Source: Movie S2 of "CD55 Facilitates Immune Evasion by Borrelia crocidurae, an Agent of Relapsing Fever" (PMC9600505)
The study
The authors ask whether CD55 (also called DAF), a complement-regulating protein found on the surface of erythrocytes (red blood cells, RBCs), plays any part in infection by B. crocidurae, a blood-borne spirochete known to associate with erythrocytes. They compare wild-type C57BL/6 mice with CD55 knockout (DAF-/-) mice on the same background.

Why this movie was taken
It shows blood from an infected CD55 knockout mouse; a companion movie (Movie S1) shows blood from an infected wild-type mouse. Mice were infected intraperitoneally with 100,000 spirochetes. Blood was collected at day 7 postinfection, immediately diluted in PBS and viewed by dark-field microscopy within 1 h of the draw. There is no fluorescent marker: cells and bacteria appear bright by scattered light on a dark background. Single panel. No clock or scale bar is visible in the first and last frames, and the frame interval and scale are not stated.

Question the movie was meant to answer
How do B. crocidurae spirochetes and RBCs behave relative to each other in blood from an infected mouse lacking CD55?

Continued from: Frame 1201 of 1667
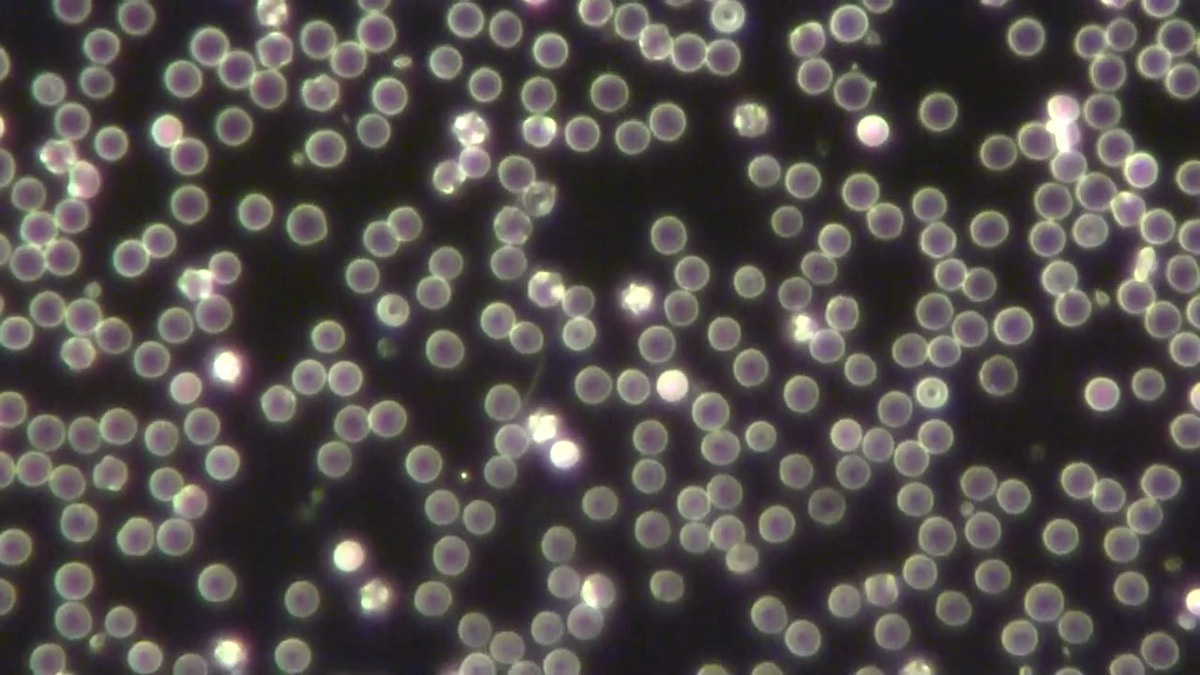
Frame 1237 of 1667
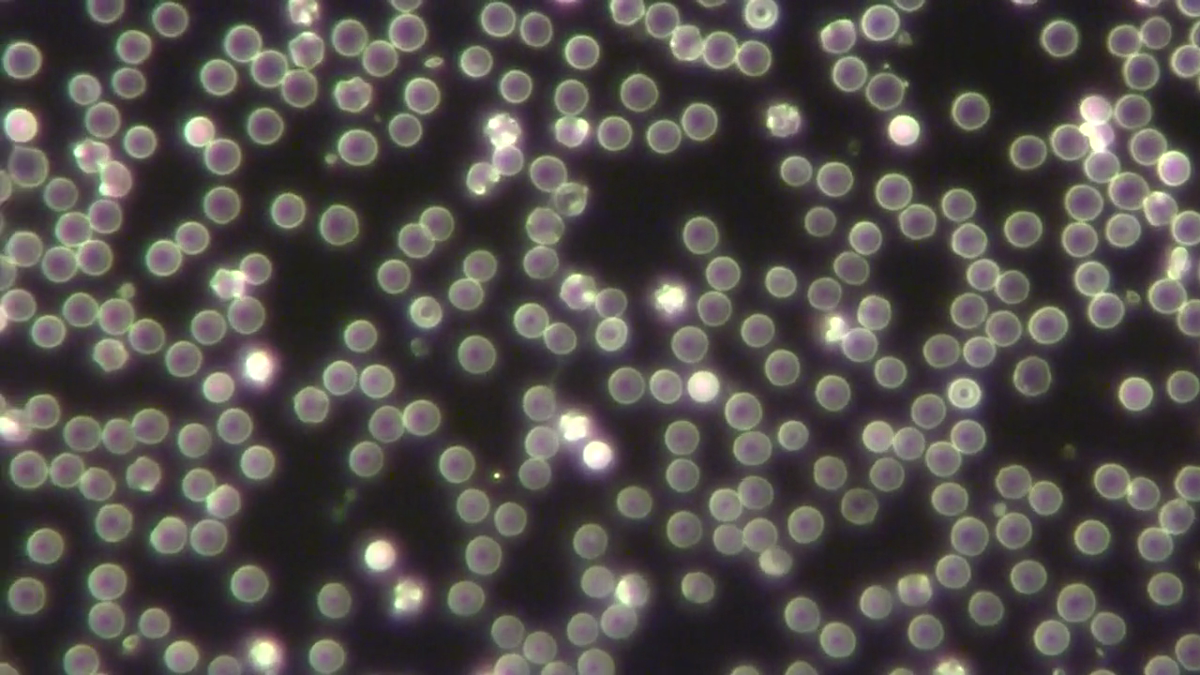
The spirochete stays paused beside the crenated cell even while the field is almost still, so the lack of swimming seen here is not masked by stage movement. For most of the interval the visible part keeps its slant and place, with its lower end next to the smooth RBC and its upper part hidden where it crosses the pair. All the cells then slide together by a little under one RBC diameter, now at right angles to the earlier slides, again fitting stage movement.

The smooth RBC beside its lower end edges slightly toward the bacterium and the crenated cell. This small, gradual shift is no larger than ordinary jostling, and the RBC stays round, so it does not show that the spirochete is pulling it.

The filament is harder to follow by the end, probably through motion blur or a slight change in height; this need not mean that it has left. No rosette forms and no RBC visibly lyses, so brief or loose contact remains as likely as simple proximity.

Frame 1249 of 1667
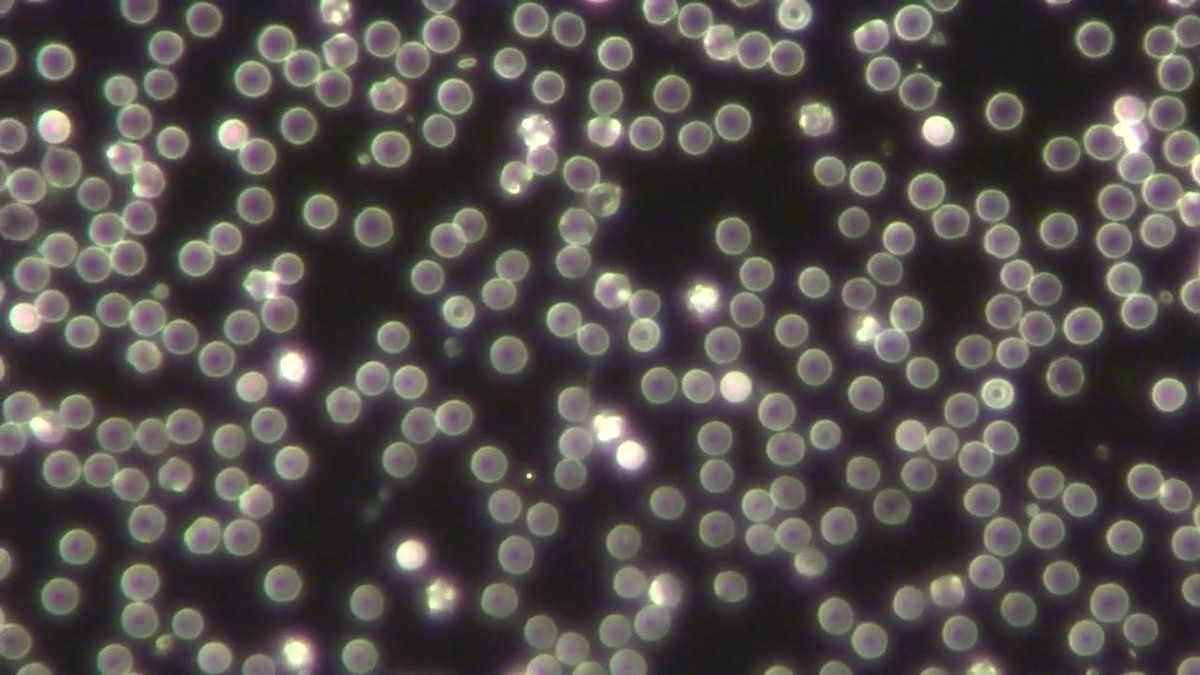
The spirochete is still paused across the RBC pair, with no swimming of its own that I can detect. Its body remains faint but can be followed again, emerging beside the lower cell of the pair and running to the smooth RBC next to the crenated cell. This supports my earlier view that it had only become harder to see, probably through blur or a slight height change, and had not left.

All the cells slide together by about one RBC diameter, and the bacterium keeps its place among them, again fitting stage movement. Its outline is too soft, and the interval too short, to show flagellar bending or tell attachment from proximity. The neighbouring RBCs keep their shape and spacing, crenated cells stay crenated and no rosette forms, so nothing new is learned about binding without CD55.

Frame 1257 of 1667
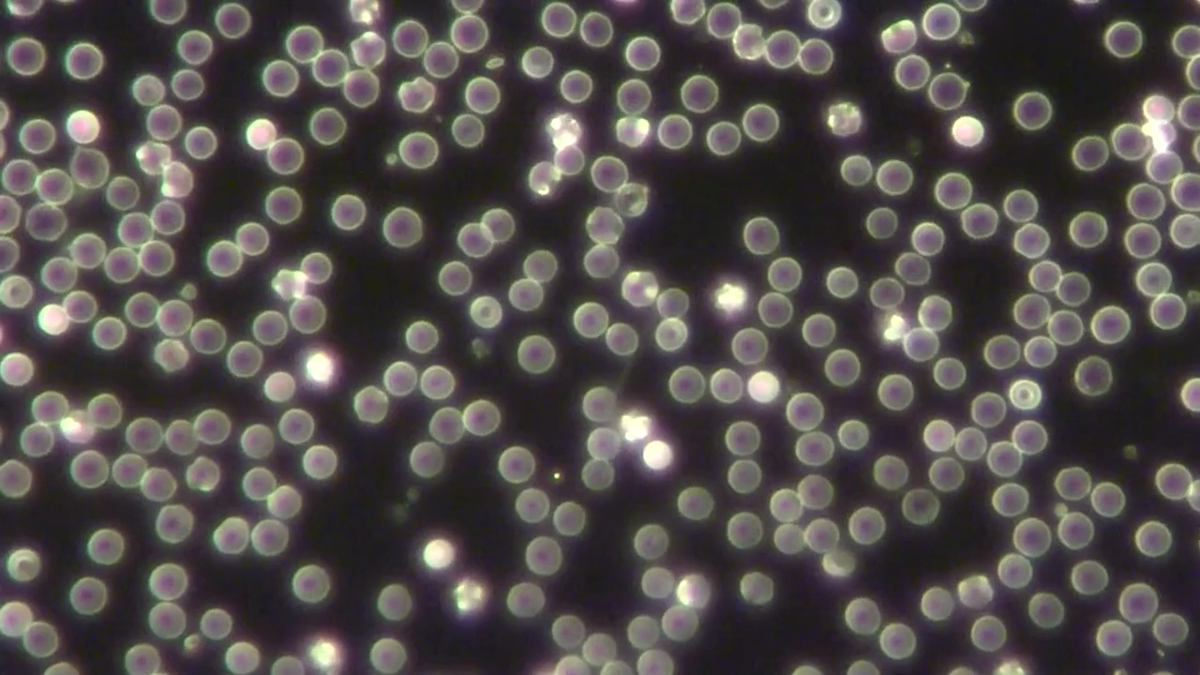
The spirochete remains paused across the RBC pair, showing no swimming of its own. All the cells slide together by a little under one RBC diameter, mostly in one quick step before nearly stopping, and the bacterium keeps its place and general slant among them, again fitting stage movement.

As the slide ends, the visible part of its body becomes somewhat easier to trace, from beside the lower cell of the pair to the smooth RBC beside the crenated cell. Less blur or a small height change probably explains this better than new bending, and it confirms that the bacterium is still there. It overlaps or lies close to several RBCs, but neither attachment nor a flagellar wave can be resolved. The neighbouring RBCs keep their shape and spacing and no rosette forms, so nothing is added about binding without CD55.

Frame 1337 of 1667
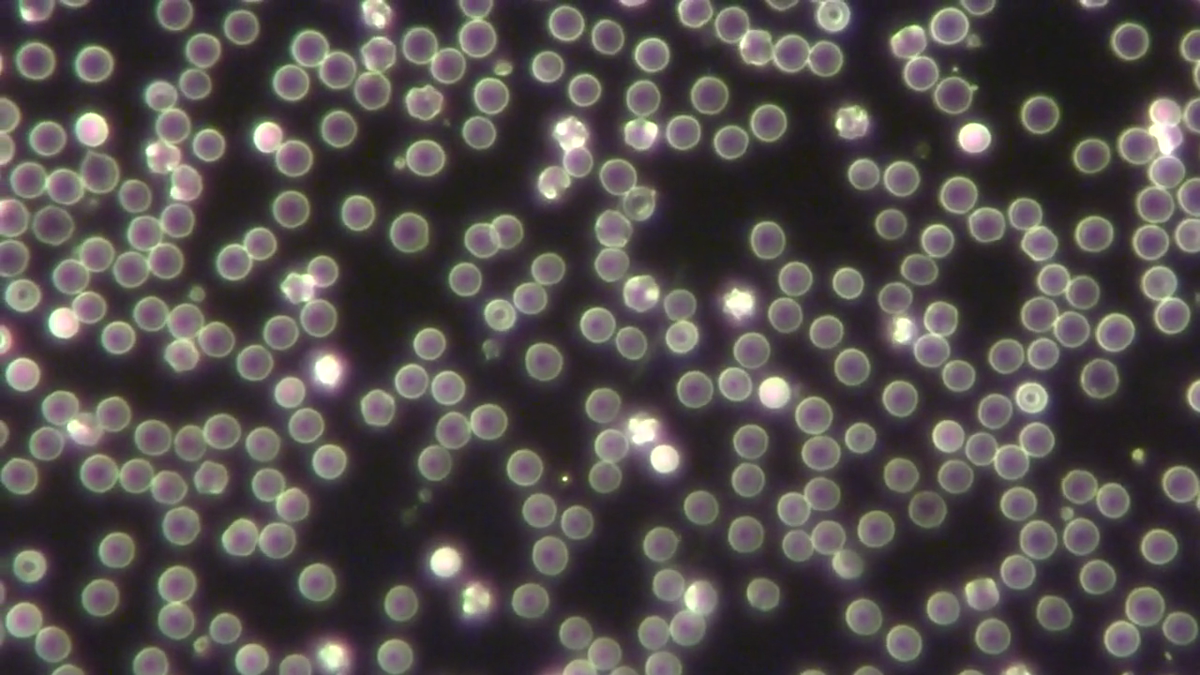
The spirochete breaks its pause and slips backward along its axis, back across the RBC pair toward the gap it had left. The body holds its place until about frame 1294. Its lower end then withdraws from the crenated cell below by about one RBC diameter, while a faint upper tip emerges beyond the upper cell of the pair by about frame 1330. The field drifts by only about a quarter of an RBC diameter, so this is the bacterium's own movement, probably a flagella-driven reversal like those seen earlier.

The filament shortens and fades below the pair because it has moved up under or over these cells, with a small focus change also possible as RBC rims sharpen. Sliding back past the same RBCs argues against a firm bond to any of them. The pair is not dragged along or dented. Crenated cells turn slightly but stay crenated, smooth RBCs only jostle, and no rosette or lysis appears.

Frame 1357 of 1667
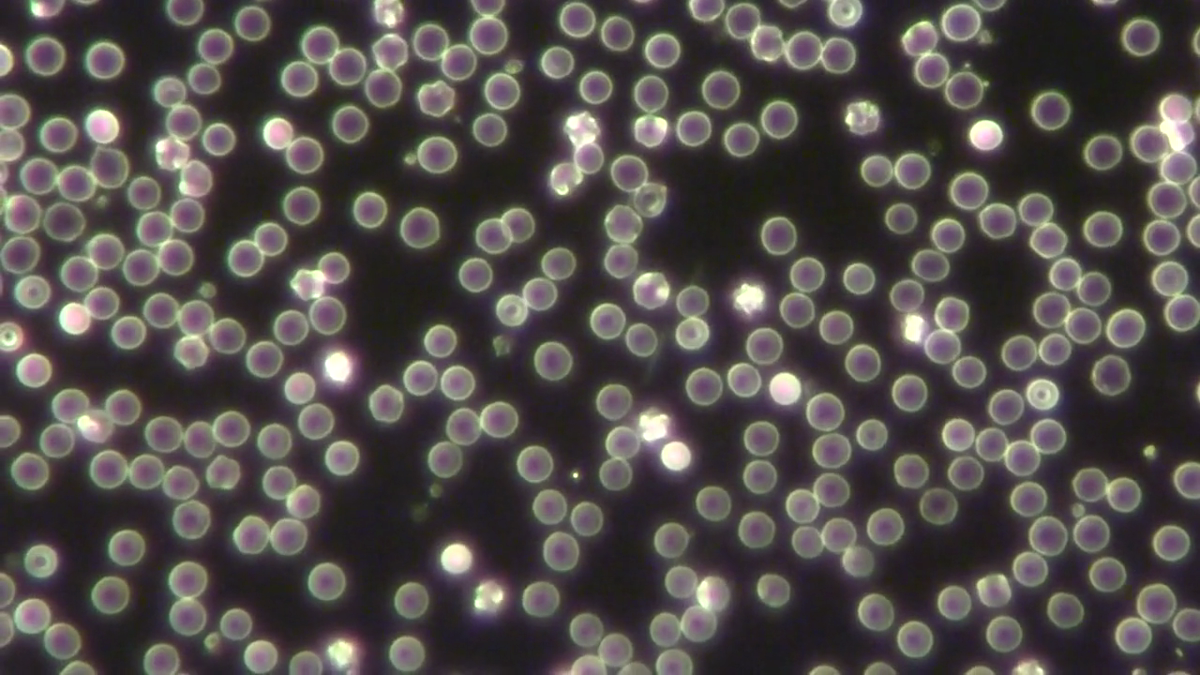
The spirochete now lies across the RBC pair, with one end showing just beyond its upper cell and the other below its lower cell. The two traces share a slant and appeared as the bacterium slid backward, so they are the two ends of one long body passing over or under these RBCs.

Over this short interval it pauses again: the upper tip keeps its place and the lower part shows no clear bend or advance. All the cells slide together by about a third of an RBC diameter, mostly early, which again fits stage movement. The pair stays round and undented, and no other RBCs gather around it. A body lying across two RBCs might be holding them, but overlap at another height looks the same, and its easy slide across them favours overlap or a weak hold.

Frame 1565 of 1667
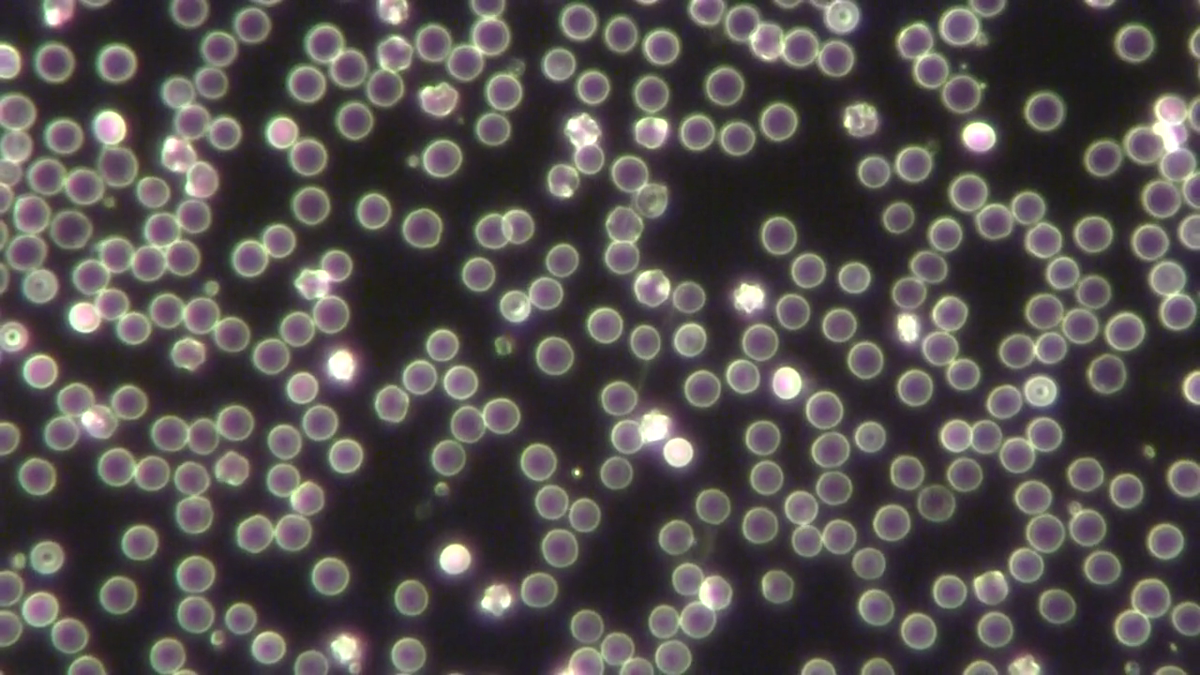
The spirochete lies across the RBC pair until about frame 1450, then turns and slides forward again by roughly half an RBC diameter. Its upper tip disappears behind the pair and the crenated cell beside it, while its lower end extends back toward the crenated cell below. It is thus shuttling over the same RBCs, probably by flagellar reversal, instead of being fixed to them.

The two RBCs of the pair move apart by about a third of a cell diameter, so the bacterium is not drawing them together, although drift alone could separate them. As the space between them and the RBC alongside opens, more of its slanting body can be traced, but no flagellar wave can be followed.

Late on, a faint, broad, curved body appears among RBCs beyond the lower crenated cell. It is too wide for a spirochete and is probably a platelet or fragment out of focus.

Cells across the field shift inward by about one per cent, in proportion to their distance from its centre, which fits refocusing rather than flow. Crenated cells turn without visibly recovering, and no rosette or lysis appears despite the absence of CD55.

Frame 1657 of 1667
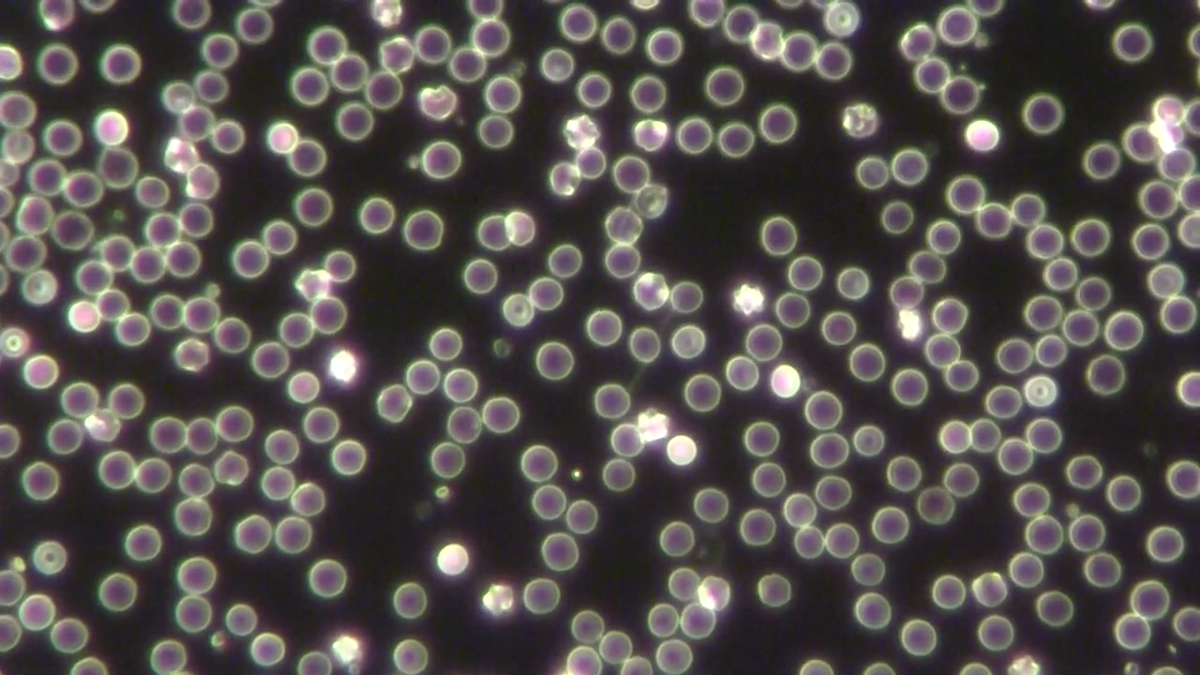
The spirochete ends this stretch still lingering among the same RBCs, with no new run or clear reversal. Its faint body slants from the crenated cell beside the upper RBC of the pair, passes between the lower RBC and its neighbour, and reaches toward the crenated cell below. It tilts a little but is too dim to follow a flagellar wave. The smooth RBC beside its lower part edges away by about a fifth of a cell diameter, staying round and leaving the filament behind. That argues against a firm bond to this particular cell, though not against loose contact with others.

The faint body beyond the lower crenated cell now looks round, with a bright spot inside, and is smaller than an RBC. It is probably a platelet drifting into focus, though a membrane fragment cannot be excluded. Another small platelet-like body wanders by nearly half an RBC diameter while the RBCs around it barely move, as expected if Brownian motion displaces smaller particles more. A few RBCs and platelet-like bodies brighten or dim, probably by tilting or changing height. Crenated cells stay crenated, and no rosette or lysis appears. Nearness without visible capture remains the best reading, but one faint filament cannot show whether CD55 loss causes it.

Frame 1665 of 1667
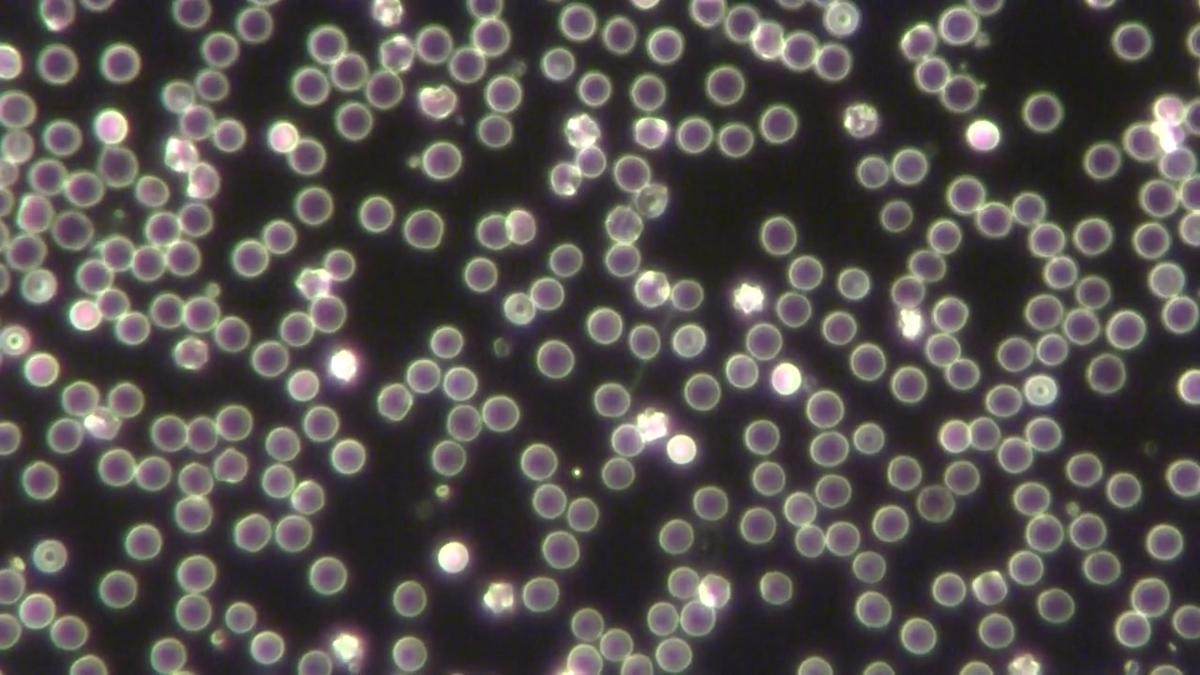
The spirochete does not visibly move relative to its neighbours in this very short interval. Its faint body keeps the same slant among the same RBCs above the crenated cell, still too dim to show a flagellar wave or an attachment point. All the cells jitter together by a small fraction of an RBC diameter and keep their spacing, so this is movement of the whole field, not a response of the cells. Smooth RBCs stay round, crenated cells stay crenated, and no rosette or lysis appears.

The movie therefore closes with one motile bacterium that has shuttled, run and paused among RBCs lacking CD55 without visibly towing, denting or gathering them. It repeatedly slid past or across RBCs and could leave them, so any contact was loose or brief. Whether losing CD55 weakens binding needs comparison with wild-type blood and counts across many bacteria.

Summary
*B. crocidurae* swims by bending its helical body with periplasmic flagella, so in diluted blood it can pass, touch or hold RBCs. One faint spirochete, about three and a half RBC diameters long, is followed throughout. From about frame 100 it slides lengthwise away from an RBC pair into a central gap. Until about frame 935 it shuttles forward and back along its axis, mostly by a third to one RBC diameter at a time. It then runs steadily forward, and by frame 1041 has covered more than two RBC diameters. It passes under or over a crenated cell and its smooth neighbour, with both tips visible together near the end. It pauses across a new RBC pair, kinking sharply near frame 1100, slips back about one RBC diameter between frames 1294 and 1330, and slides forward again after about frame 1450. The shared slides at frames 1181–1257 fit stage movement. RBCs mainly jostle, crenated cells stay crenated, and no lysis is visible. The frame interval is unknown, so no speeds can be given.

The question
The movie answers this partly. In this CD55 knockout blood, a motile spirochete spends its time close to RBCs but slides past and across them without towing, denting or gathering them (frames 209, 1041, 1337 and 1565). An RBC beside it moves away near frame 1657, and the pair it crosses separates by about a third of a cell diameter by frame 1565, so there is no sign of firm capture or a rosette. Loose contact remains possible, because the faint body may overlap cells at another height. In the companion wild-type movie, a spirochete remains strung between the same compact RBC and a small RBC group in all sampled frames, even as those cells shift. The contrast fits weaker RBC holding without CD55, but one bacterium in each movie cannot show that CD55 is needed for binding. That requires counts of many spirochetes.

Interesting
1. The spirochete alternates pauses, back-and-forth movement and one long run, always along its own axis. In other spirochetes, reversals and pauses come from changes in flagellar rotation at the two ends (PMC7225975). I am confident of the reversals and the run, but not of whether RBCs obstruct or loosely hold it during pauses. High-speed, multi-plane tracking with and without RBCs would test this.

2. A faint break stays near mid-body, travels with the bacterium, and lets the two halves tilt separately (frames 94–109 and 730–829). It could be a division site, or a bend out of focus. I favour division only moderately; a membrane or DNA stain would tell.

3. Crenated cells stay crenated from frame 1 to frame 1665, while most RBCs stay smooth. A stable subset could be older, complement-damaged or changed by handling. I am confident that the shape persists, but not of its cause. Staining for C3 fragments and comparing uninfected knockout and infected wild-type blood would help.

4. Some RBCs keep the same partners, such as a crenated cell beside a compact, strongly scattering one, through the jostling and with no spirochete visibly between them. This could be weak RBC adhesion, or simply slow diffusion after settling. I am unsure which. Gentle flow, with uninfected controls, would separate them.

